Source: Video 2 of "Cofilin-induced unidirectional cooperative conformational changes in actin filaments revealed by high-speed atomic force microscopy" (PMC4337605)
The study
The authors use high-speed atomic force microscopy on purified proteins in buffer to follow cofilin on actin filaments, measuring filament height and half helical pitch (the spacing between successive height peaks along the double helix).

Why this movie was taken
Single cofilin molecules are too small to image individually, so human cofilin was fused to half of the Dictyostelium alpha-actinin rod, about 10-12 nm long, as a visible marker (cofilin-rod). Rabbit skeletal muscle actin filaments lie on a positively charged lipid bilayer on mica, in F buffer (pH 6.8) with 1 mM ATP and a low concentration, 75 nM, of cofilin-rod without His-tag. There is no fluorescence: the image is a height map, Z-scale 0-12 nm. Single view, opening with a title card. Imaged at 4 frames/s, played at 5 frames/s; the observation covers about 90 s. Blue arrowheads are marks added by the authors. No printed clock is known.

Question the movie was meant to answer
Can individual cofilin-rod molecules be seen on a filament, how do they behave over time, and does the filament's height, helical spacing or integrity change around them?

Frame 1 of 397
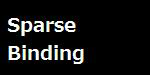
Actin filaments are two strands of actin subunits wound around each other, so a height map of a bare filament lying on a surface should show a row of peaks where the strands cross over, about 36 nm apart. Cofilin is a small protein that fits between neighbouring subunits along a strand, favouring ADP-actin. In cells it helps recycle actin by cutting aged filaments. Other work shows that bound cofilin tightens the helical twist, making the half pitch shorter, and that binding is cooperative: one bound molecule makes the next more likely, so clusters grow, and filaments tend to break near the edges between decorated and bare stretches.

What is hard to see is the start of this process, when a single molecule lands. Here each cofilin carries a 10-12 nm alpha-actinin rod, which should appear as a bump or side projection on the filament. At 75 nM, isolated binding should be common enough to catch, and the question is whether one molecule stays or leaves, and whether it alters the helix or breaks it. The rod itself could alter binding or obstruct neighbours.

This frame is only the title card, "Sparse Binding", so no filament or cofilin is visible yet and their starting state remains unknown.

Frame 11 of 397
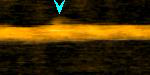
A single actin filament crosses the whole field, unbroken, and one cofilin-rod has probably docked on its side. At the authors' arrowhead, a small projection leaves the filament edge and is clearly lower than the filament's crest. This fits a thin rod held out sideways by a cofilin wedged between two subunits, with the rod making visible a molecule that would otherwise be lost in the filament's own relief. Because the movie opens with the projection already there, its landing was not seen. A single frame also cannot rule out a passing contact or a stray protein resting on the lipid against the filament, so persistence at the same site will be the test.

No taller stretch stands out around the projection, as a growing cofilin cluster would be expected to produce from other work. That favours an isolated molecule. The crossover peaks are too indistinct here to judge whether the half pitch has changed.

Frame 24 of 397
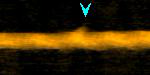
The cofilin-rod stays attached for about 3 s. This persistence makes a passing contact unlikely and supports a cofilin bound to the actin. The projection recurs on the same edge while moving first one way along the field, then partly back. A crest of the filament stays beside it through the later part of the interval, so filament and rod are probably shifting together, by drift or by sliding on the lipid, rather than cofilin walking along the helix. A stray protein fixed on the bilayer would be left behind if the filament slides, though drift would carry both.

The projection fades to a slight swelling and then stands out again, without a lasting loss. A flexible rod swinging, or being pushed by the tip, would do this while the cofilin end stays bound.

Alternating crests and dips are now clearer, but no lasting taller stretch or break appears around the site. A small change in half pitch cannot be judged by eye.

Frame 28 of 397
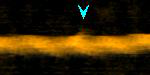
Over about 1 s, the rod becomes much harder to see, though cofilin has probably not let go. The projection is clear at first, then flattens, almost merges with the filament edge, and returns as only a thin, low ledge beside the same crest. Had the cofilin left, a second molecule would have had to land at the same place within a fraction of a second, which is unlikely at 75 nM. The bound rod more likely swings, folding against the actin or being pushed there by the tip. Such a brief loss is too close to frame-to-frame variation to count as unbinding and rebinding, but departure may be near, and the next second should tell.

The filament also shifts slightly sideways with the projection still on its edge, as expected for an attached molecule, though drift would look the same. The actin stays continuous, with no lasting rise in height around the site.

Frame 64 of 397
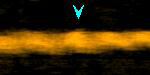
The cofilin-rod stays bound for another 9 s or so, taking its visible stay to about 13 s, so the earlier suspicion that it might be about to leave was wrong. The rod is faint at first, stands out clearly midway, then shrinks again to a low ledge beside the same crest. This reversible pattern fits a tethered rod changing its pose better than repeated exchange of molecules, although a quick replacement cannot be excluded.

The filament meanwhile flexes sideways, one arm shifting relative to the other, and the projection follows its edge. That strengthens the case for attachment to actin rather than to the lipid. For a few seconds the bend lies close to the bound site, then relaxes without a break. Cofilin is known to soften filaments, but thermal motion or tip drag could explain one passing bend.

The crest beside the rod stands a little higher than the mean of the crests on either side in about 95% of views, by roughly 6% of the displayed height. The cofilin itself, the rod lying partly over the actin or ordinary variation between crests could explain this. It does not spread to the next crests, so nothing yet points to a growing cluster.

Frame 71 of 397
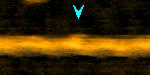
The cofilin-rod is still bound about 2 s later, bringing its visible stay to roughly 15 s, and only the rod's pose has changed. The projection rises from a low ledge to a distinct bump for about a second, then thins to a ledge again beside the same crest. This repeats the earlier cycle and probably reflects a flexible rod swinging out and lying back while the cofilin stays lodged between actin subunits.

The actin filament also straightens, one arm moving into line with the other without breaking, so any local softening by cofilin has not yet led to severing. A raised object enters at the edge of the field as the filament shifts the same way, so part of this movement is probably drift of the whole view. The shared shift therefore adds little evidence for attachment; persistence beside one crest is stronger. No second projection appears, and no taller stretch spreads beyond the crest beside the rod, as a growing cluster would require.

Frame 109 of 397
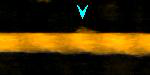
The cofilin-rod holds on for about 9-10 s more, so its visible stay is now roughly 25 s, with no lasting loss. Cofilin therefore probably sits in a stable site between actin subunits, while the flexible rod keeps changing pose: the projection is prominent early on, merges with a broad swelling of the edge, weakens, then stands out as a low peak beside the filament. Unseen exchange at the same site remains possible.

The actin stays continuous, and no second projection appears beside the first. The filament looks taller at the end, but along its whole length while the lipid looks lower, so a shift in the height baseline explains this better than cofilin decoration. The crossover crests are clearer now, and averaged over the interval the half helices on the two sides of the rod have equal lengths, so strong overtwisting on one side is absent.

This long-lived binding has not visibly nucleated a cluster. That need not mean one molecule is unable to start one: with a reported on-rate of only about 0.013 per micromolar per second for each site [PMC4443854], a neighbour is not expected to land within 25 s at 75 nM.

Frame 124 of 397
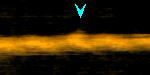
The cofilin-rod stays bound for nearly 4 s more, about 28 s in all, which again fits a cofilin held in one stable actin site while its tethered rod changes pose. The projection thins to a faint nub, stands out clearly for about half a second, merges with a broader swelling of the edge, and ends as a small peak, always beside the same crest.

The actin filament looks lower and narrower by the end, along its whole visible length. This reversal supports the earlier reading that its taller look came from a height baseline or tip-tracking change; bound cofilin would be expected to raise a particular stretch and keep it raised. The edge does bulge around the bound site in the last second, but the rod lying against the actin could explain that, so it is not yet evidence of a second cofilin. The filament remains unbroken, and the blurred crests do not allow a fair reading of half pitch.

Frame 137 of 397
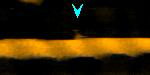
The cofilin-rod stays bound for about 3 s more, reaching roughly 31 s, and the bulge beside it proves temporary. The projection stands out as a small peak, broadens into a rounded cap, then ends as a narrow, faint spur with the filament edge almost straight on either side. A second cofilin that had docked and stayed should have left a lasting swelling, so the rod lying partly against the actin explains the bulge better. The spur is broken into short streaks, probably because the flexible rod moves between successive passes of the tip while its cofilin end stays anchored.

The filament again looks taller and broader along its whole visible length, repeating the earlier reversible change in baseline or tracking rather than local decoration. Its crests are distinct again, one still beside the rod and the others roughly evenly spaced, with no obvious overtwisted stretch. The actin remains unbroken, so this single long-lived binding has still produced no visible cluster or cut.

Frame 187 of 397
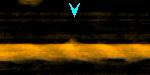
The cofilin-rod remains at its site for about 12 s more, roughly 44 s in all, without starting a visible cluster. The rod weakens early on to faint streaks above the actin and recovers to a clear peak. Midway it stays mostly low for about 2 s, vanishing altogether in one view some 39 s into the stay, before it stands out again a quarter of a second later as a streaky spur and then a peak. So short an absence fits the changing pose of one tethered molecule, although exchange during the faintest moments remains possible. The positively charged lipid may also hold the rod and slow its departure, so this stay need not match that of untagged cofilin.

The rod reappears beside the same crest, suggesting that the filament has neither rolled noticeably on the lipid nor changed its helical register at the site. The flanking crests remain roughly evenly spaced, their mean half pitch steady to within about 1%. The crest beside the rod is slightly higher than its neighbours in more than 90% of views, by only about 3%, and this does not spread. The actin briefly bends near the rod, then straightens without breaking, so one bound cofilin has still not led to a cut.

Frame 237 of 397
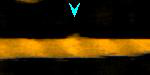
The cofilin-rod stays bound for another 12 s or so, about 56 s in all, and the rod now shows its length and flexibility well. It reaches out furthest about 4-6 s into the interval, shortens, tips to one side and then the other of the crest, and ends as a low ledge. If the crests are the usual 36 nm apart, its greatest reach is roughly 8-10 nm, close to that expected for one 10-12 nm rod partly extended, though the tip's width blurs this estimate. The projection almost vanishes in a few single views but is back in the next one. The foot stays by the same crest while the end moves, as expected for a cofilin anchor with a swinging rod.

The crests are clear in most views, and those flanking the site keep a steady spacing, so no strong local overtwisting is seen. That fits other work in which an isolated cofilin disturbs only the next one or two subunits [PMC10599439], too little to shorten a whole half helix much. The crest beside the rod is slightly higher than its neighbours in nearly every view, by about 3%, without spreading. The actin tilts slightly and recovers unbroken.

Nearly a minute of occupancy has recruited no visible neighbour, but at 75 nM that may simply reflect slow landing rather than a special barrier to starting a cluster.

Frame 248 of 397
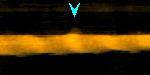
The cofilin-rod remains bound for nearly 3 s more, taking its visible stay to about 59 s, while its rod moves faster than the images can follow. The rod first reaches outward as a broken, streaky spur, then gathers into a clear peak, breaks into streaks again, and settles as a low hump beside the same crest. The streaks suggest that the free end changes position between neighbouring scan lines, probably within milliseconds, with thermal motion or tip contact driving it. The cofilin foot does not share this motion, which again points to a firm actin anchor with a loose tether.

The crest beside the rod is higher than the mean of its two neighbours in every view here, by about 5%. This small, steady excess could come from the cofilin itself or from the rod lying partly over the actin, and it stays confined to one crest. The flanking crests keep roughly even spacing and the filament stays continuous, so there is still no sign of a growing cluster or a cut.

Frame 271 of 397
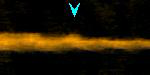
The cofilin-rod stays bound for nearly 6 s more, about 65 s in all, and its rod still moves without the cofilin visibly letting go. The rod narrows to a spur, shows as a small cap and a peak, then merges into a broad swelling of the actin edge before ending as a low hump at the same site. The swelling is brief, so the rod lying against the filament explains it better than a second cofilin docking.

The actin also bends slightly at the site, by about 5 degrees, and by the end the arm on one side of the rod looks lower and narrower than the other. The whole filament has dimmed, so uneven tip tracking is more likely than a cluster. The neighbouring crests drop further than the crest beside the rod, which now stands about 7% above them in every view: something there, the cofilin or its rod, keeps that one crest high while the bare actin around it is tracked lower.

The filament remains unbroken. The flanking crests seem nearer or farther from one view to the next, but averaged over the interval the half pitch is within about 1% of its value just before, so this is scatter rather than a change in twist.

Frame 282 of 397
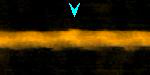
The cofilin-rod stays bound for nearly 3 s more, about 68 s in all, and the actin arm that had looked low and thin regains its height and width within about half a second. Cofilin joining or leaving a whole stretch would hardly reverse so fast, so this supports uneven tip tracking over a change in decoration.

The rod forms a broad cap, then a peak, sinks to a ledge, appears as a thin streak almost separated from the actin, and ends as a low nub by the same crest. The gap probably means the rod moved between scan lines, since the projection is still at its site afterwards.

The same arm also shows streaks along its edge and shifts sideways before straightening, probably because that length of filament is loosely held on the lipid. At the end, two faint bumps appear on the opposite edge. They could be newly docked rods, but helical relief or scan noise is equally possible unless they persist. The actin remains unbroken.

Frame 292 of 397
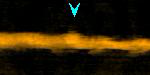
The cofilin-rod remains bound for another 2.5 s, about 70 s in all, and the two faint bumps on the opposite edge now look like helical relief rather than newly docked rods. They largely disappear within half a second, and at the end low bumps return along that edge at roughly the spacing of the filament's crests. Repeating actin strands seen from the side would give that rhythm, whereas independently landing molecules would be scattered and should persist.

The rod goes from a low nub to a small cap and a clear hump, then ends with broken streaks reaching outward from the same crest, again a loose tether on a fixed foot.

In the last second, one actin arm swings away toward the side opposite the rod, so the filament bends gently from near the bound site. That arm also looks thinner at the end, but it recovered from this before, so scanning while it moves is likelier than loss of subunits. The bend may reflect loose contact with the lipid as much as cofilin softening, and the actin stays unbroken.

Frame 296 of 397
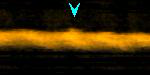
The bent actin arm recovers within about 1 s without breaking, so the bend beside the bound cofilin-rod was elastic or imposed from outside, not the start of a cut. The arm regains its width almost at once, while still tilted, and swings back nearly into line only in the last half second. The returning width means no subunits were lost. The swing probably reflects a loosely held length of filament moving on the lipid or being nudged by the tip, though some softening by cofilin cannot be excluded.

The cofilin-rod is still bound, at about 71 s, its rod going from streaks to a small peak, a blunt cap, a clear peak and a low nub beside the same crest. The separate bumps on the opposite edge merge into a continuous flank, which again argues against newly docked rods. One low bulge recurs on the recovering arm, but its shape changes from view to view, so helical relief remains likelier. The crest beside the rod still stands slightly above its neighbours, but no taller stretch spreads from it.

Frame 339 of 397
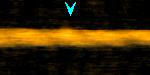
The cofilin-rod stays bound for at least 10 s more, to about 81-82 s, since its rod is still plain half a second before the end. Detached-looking streaks first appear above its usual crest, gather into a spur, weaken to a ledge and then form a distinct leaning spur, as expected for a mobile rod on a fixed cofilin foot. About 2 s before the end the projection almost vanishes, leaving a nearly smooth actin edge, but only for one view: it returns as a low cap and then as a streaky spur. In the last two views it sinks to a low swelling at the same site. Such short fades have always reversed before, so a hidden molecule is likelier than a departed one, though the swelling is scarcely more than the relief elsewhere on the filament.

While the filament looks broad, its crests are unusually distinct; those flanking the site keep the same mean spacing as before, giving no sign of strong overtwisting. The filament then narrows along its visible length, again suggesting altered tip tracking rather than cofilin loss. The crest beside the rod stays a few per cent higher than its neighbours, without spreading, and the actin remains unbroken.

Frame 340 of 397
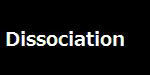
The authors' inserted card, "Dissociation", labels the next stage as the cofilin-rod leaving the actin, but it hides the filament, so no departure can be seen in this interval. The low swelling just before it could be the rod lying flat, or bare actin relief if the cofilin had already let go.

If the label is right, this molecule held on for at least about 82 s, the time its rod was followed before the card, and its landing was missed. One stay cannot give an off-rate, since single-molecule lifetimes vary widely by chance. In other work, a cofilin binds more tightly where the next site along the same strand is already occupied [PMC10599439], so a molecule that recruited no visible partner should eventually leave by itself.

The test is whether the site stays smooth for longer than the earlier fade-outs, which lasted only a view or two, and whether the actin left behind is unbroken, as it was before the card.

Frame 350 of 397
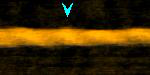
With the actin visible again, whether the cofilin-rod is still bound cannot be decided. At the authors' arrowhead no distinct rod projects from the filament, and the edge rises only slightly, about as much as it does elsewhere on the arms and much as it did just before the card. Either an empty site on bare helical actin or a rod lying flat against the filament would look like this, and the rod has lain flat and returned several times. The crest at the site is still slightly higher than the mean of its neighbours, as it was throughout the stay, which leans weakly toward a molecule still in place.

The site and its crest lie almost where they did before the card, so there is no sign that much time was cut out.

The actin is continuous and nearly straight, with no gap, kink or spreading taller stretch at the site, and its crests are spaced about as before. Cofilin sits between subunits without a covalent bond, so a lone molecule could let go and leave the actin uncut; only a longer smooth spell would show that it has.

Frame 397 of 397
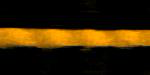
The cofilin-rod leaves the actin near the end of this interval, about 4 s before the movie stops. Until then a projection keeps returning at the marked site: low swellings and streaks at first, then several small but clear peaks, and finally a low nub. It is probably the same molecule, though a replacement is possible. The nub then fades within about half a second, together with the authors' arrowhead, and the edge stays smooth for the remaining 15 or so views. Earlier fades reversed within a view or two, so this is dissociation rather than another change of pose. The lipid looks lower at the end, but the rod showed clearly earlier against an equally low lipid, so a baseline shift does not explain the loss. The stay is then about 90 s, if the card hides no skipped time, and longer in truth because the landing was missed.

The small extra height of the crest beside the rod goes with the molecule: that crest now stands level with or slightly below its neighbours. The excess therefore probably came from the cofilin or its rod rather than from the actin alone. It was far smaller than the 1-2 nm rise reported for clusters [PMC11296705].

The actin left behind is unbroken, with clear, evenly spaced crests. Their half pitch is only about 1-4% longer than during the stay, within the uncertainty from drift, where full decoration shortens it by about 25% [PMC11296705]. This molecule unbound without visibly starting a cluster, strongly overtwisting the helix or cutting it.

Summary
Cofilin wedges between neighbouring subunits of actin's double helix; a fused 10-12 nm rod makes single molecules visible here. One cofilin-rod is already docked when the filament first appears (frame 11), so its landing was missed. Over the next 82 s a projection recurs beside the same crest (frames 71, 237, 292), alternately standing out, streaking and sinking into the edge, as expected for a flexible tether on a fixed cofilin foot; its near-complete fades last only a view or two (frames 167, 332). The filament meanwhile bends and recovers, as around 70-71 s (frames 292-296), and its overall height fluctuates, probably from baseline or tip-tracking changes. After a "Dissociation" card (frame 340) the projection returns several times, then disappears at frames 382-383 and stays away for the last 4 s or so, a stay of about 90 s if no time was cut. By frame 397 the actin is unbroken with clear crests. This lone molecule bound for over a minute and left without visibly starting a cluster or severing the filament.

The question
The movie largely answers this for one molecule. A probable single cofilin-rod is visible, clearest around frames 204-237, and remains at one site for most of the observation; unseen replacement during fade-outs cannot be excluded. Its loss is well supported, because about 15 smooth views in a row far outlast any earlier fade. Integrity is clear: the visible filament never breaks. Height changes slightly and only at one crest: the crest beside the rod averages about 2-8% above its two neighbours while the rod is present and is level with or below them after it leaves. That is far less than the 1-2 nm rise of a cofilin cluster [PMC11296705], and it never spreads. Mean half pitch beside the rod is within about 1-4% of its value after departure, against about 25% shortening in clusters [PMC11296705], so a large twist change is excluded but a subtle one is not. One stay cannot give an off-rate or show whether other single molecules behave alike.

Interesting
First, 90 s of occupancy recruited no visible neighbour. I am confident of the absence but not of a barrier: at the reported on-rate of about 0.013 per micromolar per second [PMC4443854], one given site would receive only about 0.1 landing in this time at 75 nM, before any cooperative speeding. The rod is unlikely to forbid clusters, since the same fusion forms them at 300 nM in the authors' Video 1. Counting landings beside occupied and empty sites at rising concentrations would test it.

Second, one arm bends by about 6 degrees close to the bound site and recovers within about 1 s (frames 290-296). A single cofilin might act as a soft hinge, but loose lipid contact or tip drag could do the same; confidence is low. Mapping bend positions on bare and singly bound filaments at different tip forces would help.

Third, the small extra height at the bound crest disappears with the molecule. It could be the cofilin body, the rod lying over the actin or a small local change in actin. Its size does not follow how far the rod stands out, which mildly favours something other than the rod's pose. This rests on one filament; averaging many single-molecule departures, with calibrated heights and shorter rods, would test it.

